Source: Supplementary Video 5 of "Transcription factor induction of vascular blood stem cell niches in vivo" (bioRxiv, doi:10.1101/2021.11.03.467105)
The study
The authors study endothelial cells of the caudal hematopoietic tissue (CHT), the temporary blood stem cell niche in the tail of the zebrafish embryo. They overexpress transcription factors of the Ets, Sox and nuclear hormone receptor families in embryos and test the effect on a niche endothelial reporter and on cells that carry it.

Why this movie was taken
It follows individual reporter-positive cells over time in a living Tg(mrc1a 125bp:GFP) embryo, injected at the one-cell stage with plasmids driving ETV2, SOX7 and Nr2f2 from the ubiquitous ubi promoter. GFP, shown in grayscale, reports activity of a 125 bp mrc1a enhancer used as a marker of CHT endothelial cells. Single panel, trunk region, posterior towards the bottom right. The red arrow marks a GFP+ cell described as muscle-shaped. Spinning disk time-lapse, one frame every 10 min for about 6 h; no clock is printed and the embryo's age is not stated. Scale bar 30 µm.

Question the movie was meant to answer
How do GFP+ cells in the trunk, especially the arrowed one, behave over several hours in terms of shape and position?

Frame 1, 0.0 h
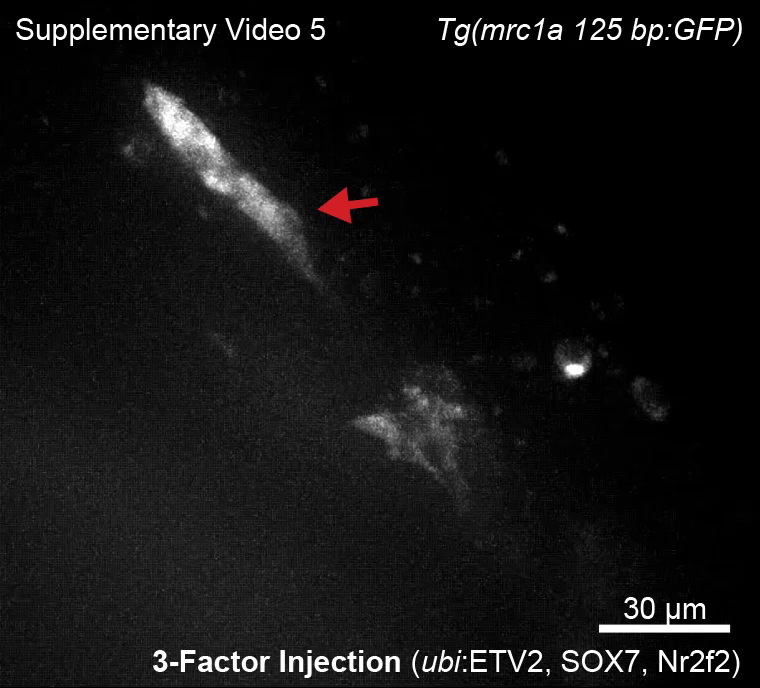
In a normal embryo, the 125 bp mrc1a enhancer is active mainly in the venous-type endothelial cells of the CHT, which line the vessels and form the pockets where blood stem cells lodge. Its activity depends on which transcription factors a cell contains. ETV2 is known as a master regulator of endothelial fate, and in zebrafish a pulse of Etv2 alone can turn fast muscle fibres into vessel cells [PMC3708712]; SOX7 supports vascular differentiation, and Nr2f2 favours venous identity. Here the ubi promoter can express all three in any tissue, and because injected plasmids are inherited mosaically, only scattered cells should receive enough of them. The test is whether such cells merely switch on the reporter or also start to behave differently.

At the start, a few isolated trunk cells are GFP+. The arrowed structure is a spindle about 60 µm long and 10 µm wide, lying along the body axis with a tapered posterior end, much as a muscle fibre would. GFP level and outline step near its mid-length, and the arrow sits beside the dimmer posterior half, so two cells overlapping end to end are possible. A differentiated fibre normally stays anchored at its ends, so movement would be telling. Posterior to it, a dimmer, irregular cell or small cluster extends thin processes, a shape closer to endothelium. GFP reports enhancer activity, not fate, and one frame cannot show where either came from.

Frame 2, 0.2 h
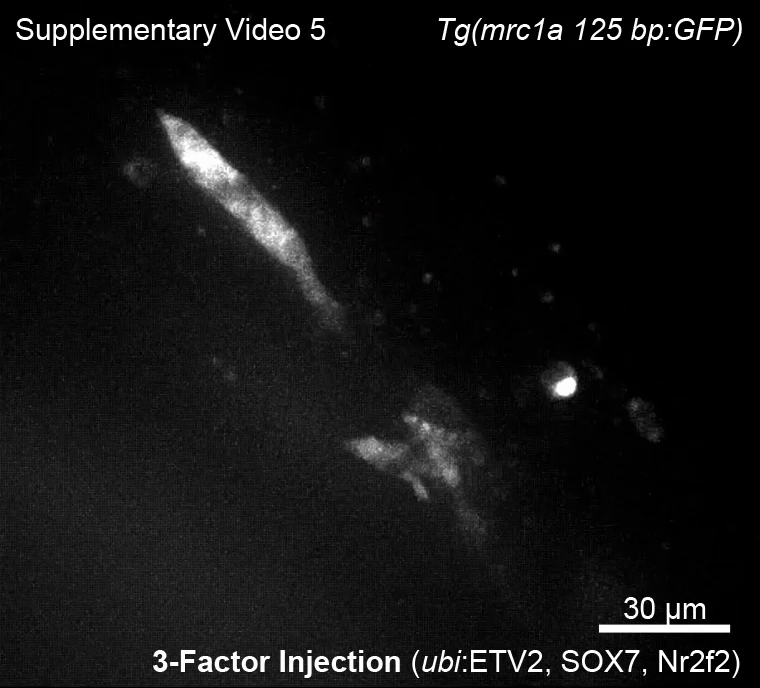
The arrowed cell is already changing shape within about 10 minutes, faster than a fibre held at both ends normally would. Its anterior end has drawn out to a point, the side bulge at mid-length has smoothed away, and the faint posterior taper has filled into a thicker, blunt-ended process. Overall length stays near 65 µm, so the cell probably shifted cytoplasm into its posterior end rather than growing, driven by actin remodelling, although a small focus change could also expose more of that process.

Position says less so far. Most neighbouring GFP+ cells and specks moved together by about 5 µm, which is the embryo growing or drifting. Beyond that, the arrowed cell gained only a few micrometres posteriorly, too little to call migration.

The posterior cluster also reshaped its processes, with one now a short, blunt projection, so the arrowed cell is not the only one remodelling. Neither change establishes an endothelial fate.

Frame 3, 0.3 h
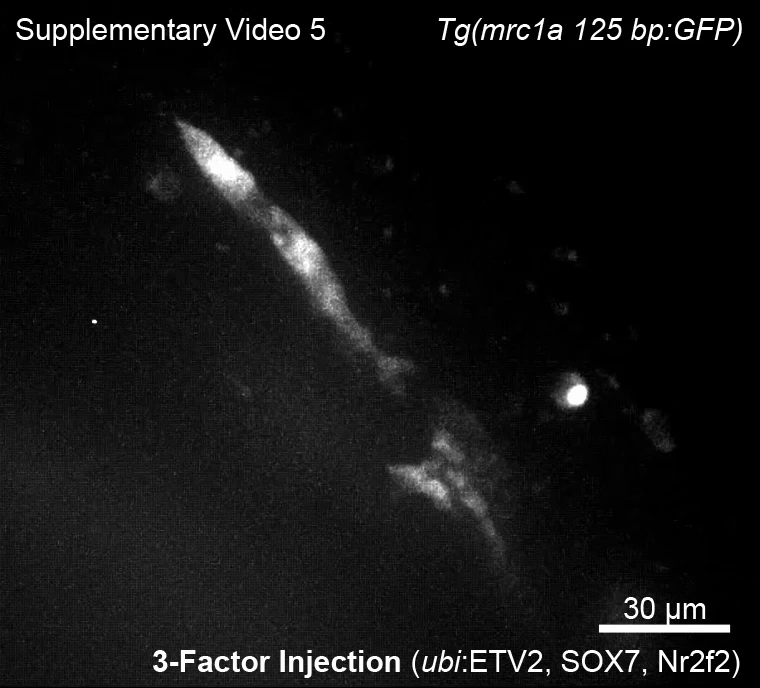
The arrowed cell is now extending along the body axis, with its posterior end leading while the anterior end of the spindle stays put. The whole spindle lengthens from about 65 to 80 µm in 10 minutes. The anterior tip moves only as far as the surrounding GFP+ specks, roughly 3–6 µm of shared drift, whereas the posterior end gains about 15 µm beyond that and flares into a small fork. A flared, advancing front suggests actin-driven protrusion, and a fibre fixed at both ends should not do this, so my earlier reading of redistribution without growth no longer holds.

Behind the front, GFP at a waist drops to about a quarter of its level in the bright anterior part and in the mid-body swelling. Two cells lying end to end, with the posterior one pulling ahead, would leave such a waist. One cell stretching between a trailing anchor and its leading end could look the same.

The posterior cluster also shifts backward a few micrometres beyond the drift and shows a clearer trailing process. The gap to the arrowed cell has roughly halved, but no contact is visible.

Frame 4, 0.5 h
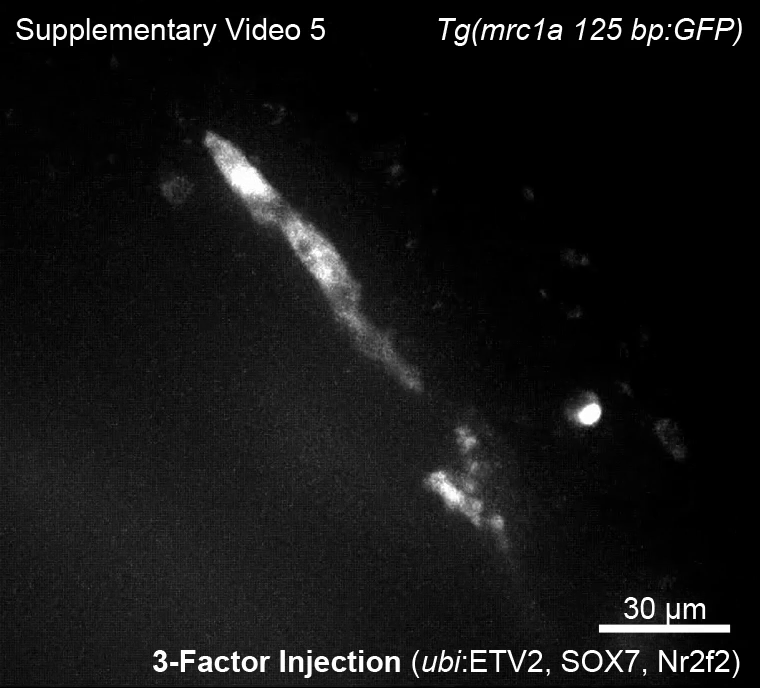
The rear of the spindle now follows its front, so the stretch of the last interval is becoming movement of the whole structure. The anterior tip shifts posteriorly about 5 µm beyond the roughly 3 µm drift shared by nearby GFP+ specks, and both bright body regions follow by about 3 µm. The front gains almost nothing, and its fork resolves into a single tapered tip. Length falls from about 80 to 76 µm. Extension followed by advance of the rear resembles crawling, probably with actomyosin contraction as rear adhesions loosen, so any trailing anchor was at most temporary.

The two bright regions keep the same spacing, about 27 µm, across the waist. One cell drawing its rear along would do this, but so would two attached cells moving together, so the spacing does not separate them.

In the posterior cluster, the anterior-pointing process shortens by about 6 µm and the trailing process fades and looks beaded, through retraction or loss of focus. The gap to the arrowed cell stays open.

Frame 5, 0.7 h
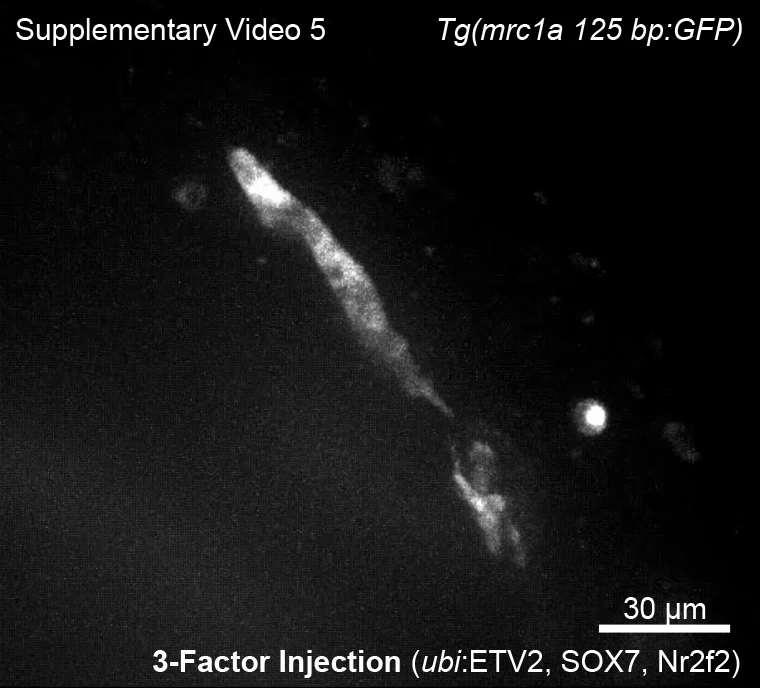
The arrowed cell is pushing its front forward again, so it resumes extension while the rear of the spindle keeps following. Its posterior tip gains about 7 µm beyond the roughly 3 µm shared drift and sharpens into a process about 8 µm long, thin enough to suggest a filopodium-like, actin-based protrusion. The anterior end gains about 4 µm, and total length rises only slightly, to about 79 µm. This makes crawling more convincing, because both ends advance in the same direction over successive intervals.

The mid-body appears to advance a little further than the bright anterior region, and the waist now curves between them. That independence fits two attached cells, the arrowed one leading, although one flexing cell remains possible.

The posterior cluster has reorganised into a branched shape, with a thin process directed at the arrowed cell and two trailing arms. The gap narrows from about 14 to 5 µm. The cells may be sensing each other, but they could also share a path; no contact is visible.

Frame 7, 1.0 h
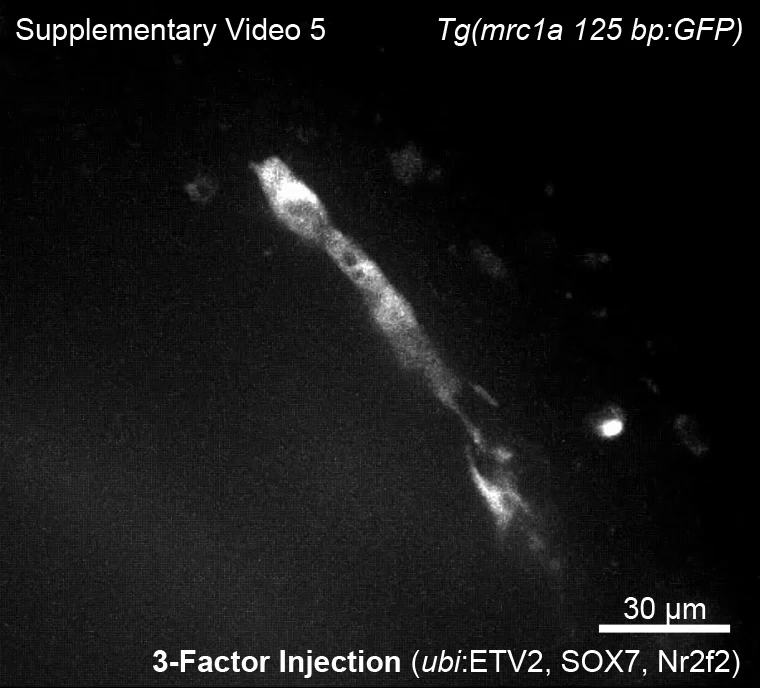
The arrowed cell keeps crawling posteriorly, and its front now explores with more than one process. Over 20 minutes the rear of the spindle advances about 5 µm and the front about 8 µm beyond the 3 µm shared drift, which runs mostly across the body axis. The leading process is now about 10 µm long, and a side spur becomes a thin, 7 µm sliver beside it, possibly a branch whose base is out of focus. Such branching resembles the protrusions of migrating endothelial cells elsewhere.

The rear gathers into a rounded bulb with a small trailing point, sharply pinched from the mid-body. This makes two attached cells more plausible, though one cell squeezing its contents forward could also pinch. Two round, GFP-excluding spots in the mid-body are probably vacuoles. Muscle fibres converted by Etv2 form large vacuoles before they extend long processes [PMC3708712], so the spots fit such a change without proving it.

The leading process now reaches the posterior cluster, which is still remodelling its arms. The visible gap has closed, but overlap in depth could mimic contact.

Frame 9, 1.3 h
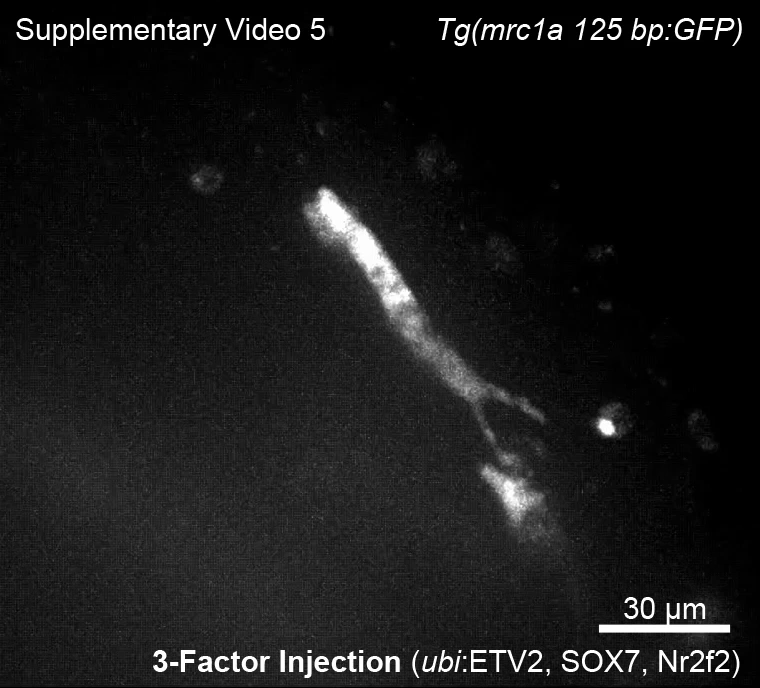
The bright rear of the spindle moves forward fast while the front keeps advancing more slowly. Over 20 minutes the rear end moves about 14 µm posteriorly beyond a shared drift of roughly 2 µm, in two similar steps, while the base of the leading process gains about 7 µm. Because the rear moves faster, length falls from about 82 to 72 µm.

The rear bulb is replaced by a bright band reaching about 30 µm forward, over the former waist and along the next stretch of the body, where it ends at a sharp drop to dimmer GFP. A brighter anterior cell sliding along and over its neighbour fits this best, since overlap would add their signals and hide the waist. One cell squeezing its contents forward is not excluded.

The front splits into two clear processes. The newer, about 15 µm long, joins the body where the earlier sliver lay, supporting a branch. It was barely visible 10 minutes before, so it regrew quickly or returned to focus.

The older process stays close to the posterior cluster, whose thin anterior arm has become short and broad. Lasting proximity is compatible with adhesion, but does not prove it.

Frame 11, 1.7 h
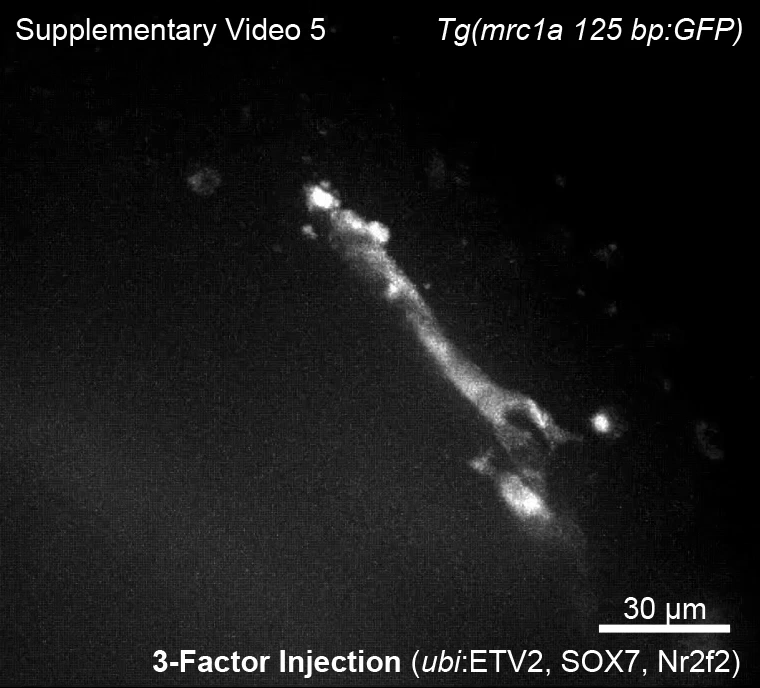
The arrowed cell keeps pushing its front posteriorly while the bright cell behind it blebs and breaks up. One side process first shoots out from about 17 to 30 µm within 10 minutes. It then shortens by roughly half as the cell body advances about 6 µm into its base, against negligible shared drift. The front now spreads into two broader arms around a dark gap, a probing then filling sequence that fits actin-driven crawling.

Blebs first bud at the rear by 1.5 h, from both the tail and the bright band. By 1.7 h a bright, rounded fragment lies at the tail, almost separated, more blebs bud from the sides, and the band between them thins and dims. Death of a second, brighter cell, probably by apoptosis, fits best because the damage is confined to the brighter part while the smooth front cell keeps protruding. A single cell shedding its tail is less likely but not excluded. Some muscle fibres converted by Etv2 also start to change shape and then appear to die [PMC3708712].

The process nearest the posterior cluster fades to a stub before a broad, faint arm appears there, which weakens the idea of a stable anchor. The cluster itself becomes more compact.

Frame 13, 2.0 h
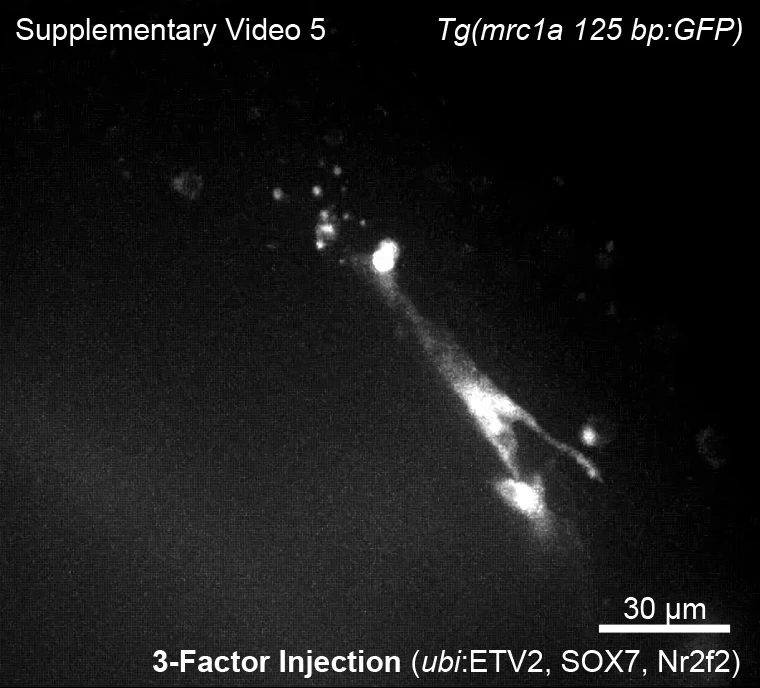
The arrowed cell gathers GFP-filled cytoplasm toward its front and keeps crawling posteriorly, while the cell behind it disintegrates. The brightest part of the body advances by about 9 µm in the last 10 minutes, leaving the stretch behind it thin and dim.

At 1.8 h GFP drops nearly to background between the rear remnant and the arrowed cell, which marks a boundary between a dying and a living part. The fragment left at the tail breaks up within 10 minutes into small puncta, then spreads over about 15–20 µm. A round, very bright bleb on the rear remnant grows or merges with its neighbours and shifts about 6 µm posteriorly. Scattering spheres fit apoptotic fragmentation of the second cell, though shed, still-GFP-filled tail pieces remain possible. The arrowed cell's continued protrusion shows that it is not dying with them.

The outer front arm gains about 12 µm in the first 10 minutes, then stops lengthening and thins into a slender process roughly 25 µm long, like an exploratory endothelial protrusion. The inner arm tapers down onto the posterior cluster, which stays put. Contact or adhesion is plausible again, though overlap in depth is not excluded.

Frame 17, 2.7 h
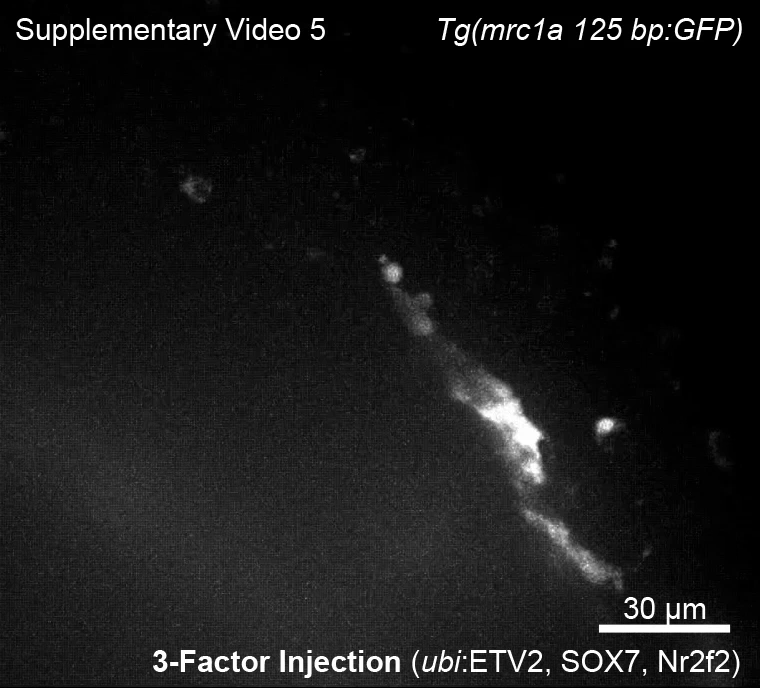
The arrowed cell has given up one of its two exploratory arms and is committing its cytoplasm to the other. The slender outer arm, about 25 µm long, shrinks to a faint stub within 10 minutes and then vanishes. The inner arm, first thin and beaded, thickens as the bright body advances about 6 µm into it beyond 2–4 µm of shared drift. Selecting one protrusion resembles migrating endothelial cells elsewhere, probably as actin assembly and adhesion win out on one side.

The posterior cluster, which earlier seemed to stay put, now stretches posteriorly into a ribbon about 28 µm long, and its rear follows by several micrometres. It looks more like one elongated cell, crawling ahead along the same axis. A faint bridge may link the two, so leading, repulsion or a shared path all remain possible.

The scattered tail puncta fade and the rear bleb dims, while the thin anterior strand beads into rounded pieces. Breakdown, clearance by phagocytes or loss of focus could explain the fading.

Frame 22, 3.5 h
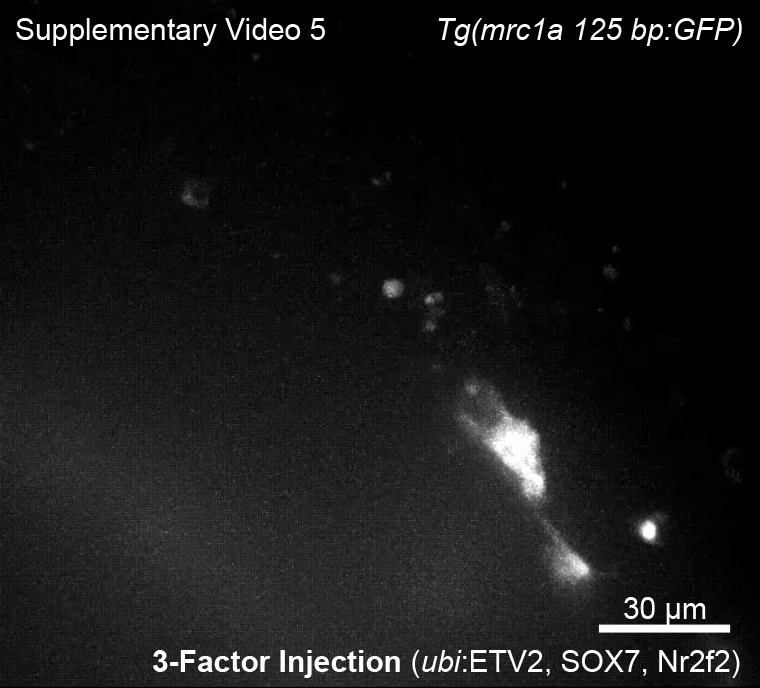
The thin strand behind the arrowed cell breaks away, leaving a compact body whose forward crawl has nearly stalled. Within about 20 minutes the strand breaks into rounded pieces that stay behind, so the continuous structure shortens from about 62 to 32 µm. The front gains only about 4 µm, barely more than the 2–5 µm shared drift. The strand is probably the last of the dying anterior cell, although a tail shed after rear contraction would look similar. The sharp border between the bright body and a dim rear lobe leaves open whether that lobe is also a remnant.

The posterior cell protrudes briefly, then pulls back into a triangular body trailing a thin tail toward the arrowed cell's front. My reading that it was crawling ahead was premature, since its leading end retreated. The tail could be a retraction fibre or an adhesive bridge.

A separate round GFP+ body, with a core about 5 µm across, had kept its place among its neighbours until now. It travels roughly 26 µm posteriorly, 14 µm of it in one 10-minute step. A phagocyte carrying GFP material is one guess; a small motile GFP+ cell is another.

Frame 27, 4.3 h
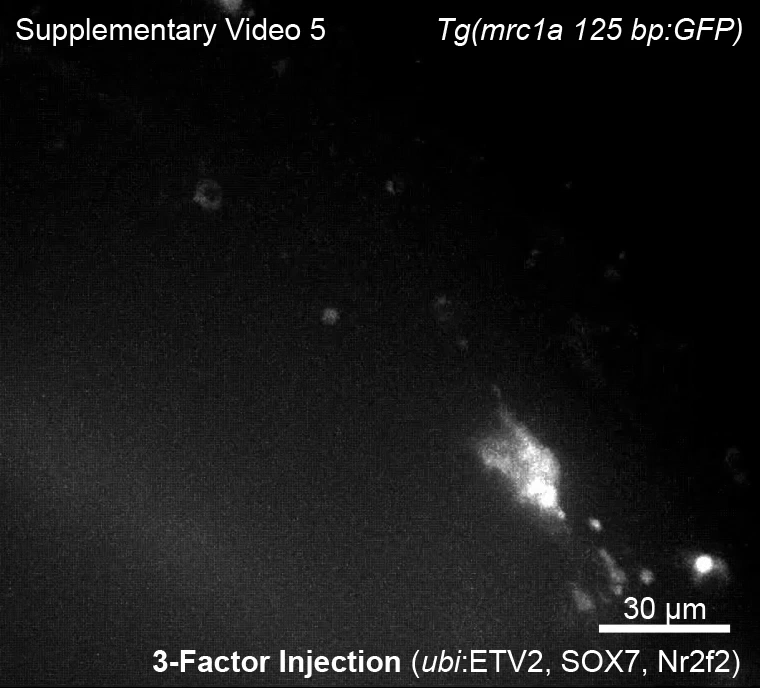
The posterior cell falls apart, while the arrowed cell stays in one piece. Within 10 minutes its triangular body and tail become irregular, rounded pieces, which scatter further and persist as small puncta. Apoptosis is the likeliest cause, so the pullback I described last time may have been its onset rather than a failed crawl; nothing here shows whether factor overexpression was toxic.

The arrowed cell keeps crawling only slowly, its front gaining about 4 µm beyond up to 3 µm of drift in 50 minutes. Its sharp bright-to-dim border blurs as GFP evens out across the body, and a thin process now points anteriorly. That favours a single cell spreading, though fading or defocus could contribute.

The posterior round body moves another 15 µm in uneven steps. It has a dim crescent beside its bright core, as it had at the start of the movie, before any visible cell death. A phagocyte remains possible, but its core cannot have come from the deaths seen here. Another round body, left behind from the dying anterior cell, moves about 16 µm, mostly across the body axis, and dims. It may be carried by an unlabelled phagocyte.

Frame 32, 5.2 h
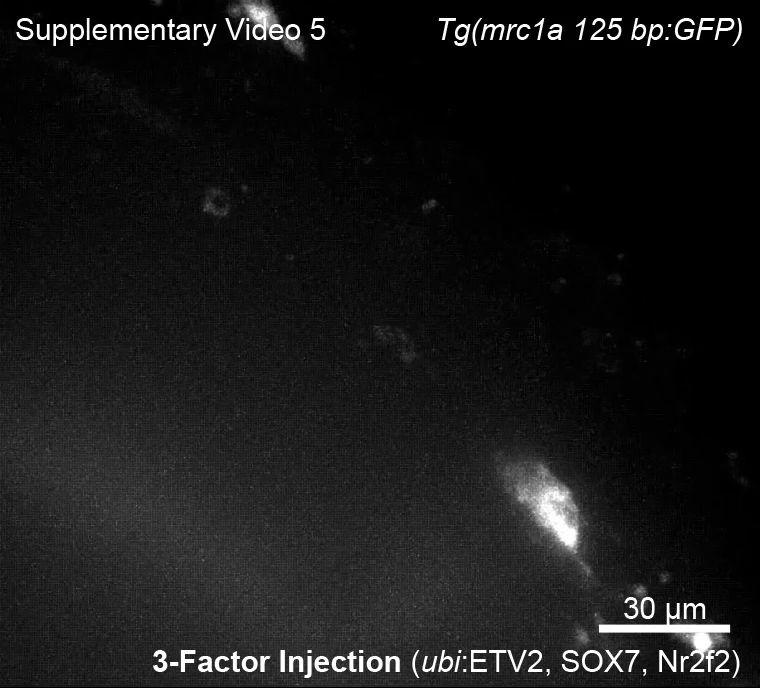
The arrowed cell has picked up its crawl again, so the near-stall was a pause rather than an end to migration. Its brightest region advances about 8 µm posteriorly beyond the 2–3 µm shared drift, and the rear follows by several micrometres as its anterior process withdraws. The front sharpens into a point, partly retracts, then keeps a thin process about 9 µm long, consistent with actin-based probing. GFP again grades from a dim rear to a bright front within one tapered outline, which favours a single polarised cell.

A second elongated GFP+ cell, farther anterior, pushes its tip into view by about 15 µm, mostly in the last 30 minutes, so posteriorly directed extension may not be unique to the arrowed cell.

The bright round body moves another 18 µm, now obliquely to the axis. Elsewhere, a dim irregular body spreads out where small puncta had lain, then shifts about 14 µm, mostly across the body axis. It comes within about 5 µm of the round fragment left by the anterior cell as that fragment fades from view. Engulfment by a phagocyte is a reasonable guess, but no contact is clear and loss of focus is possible.

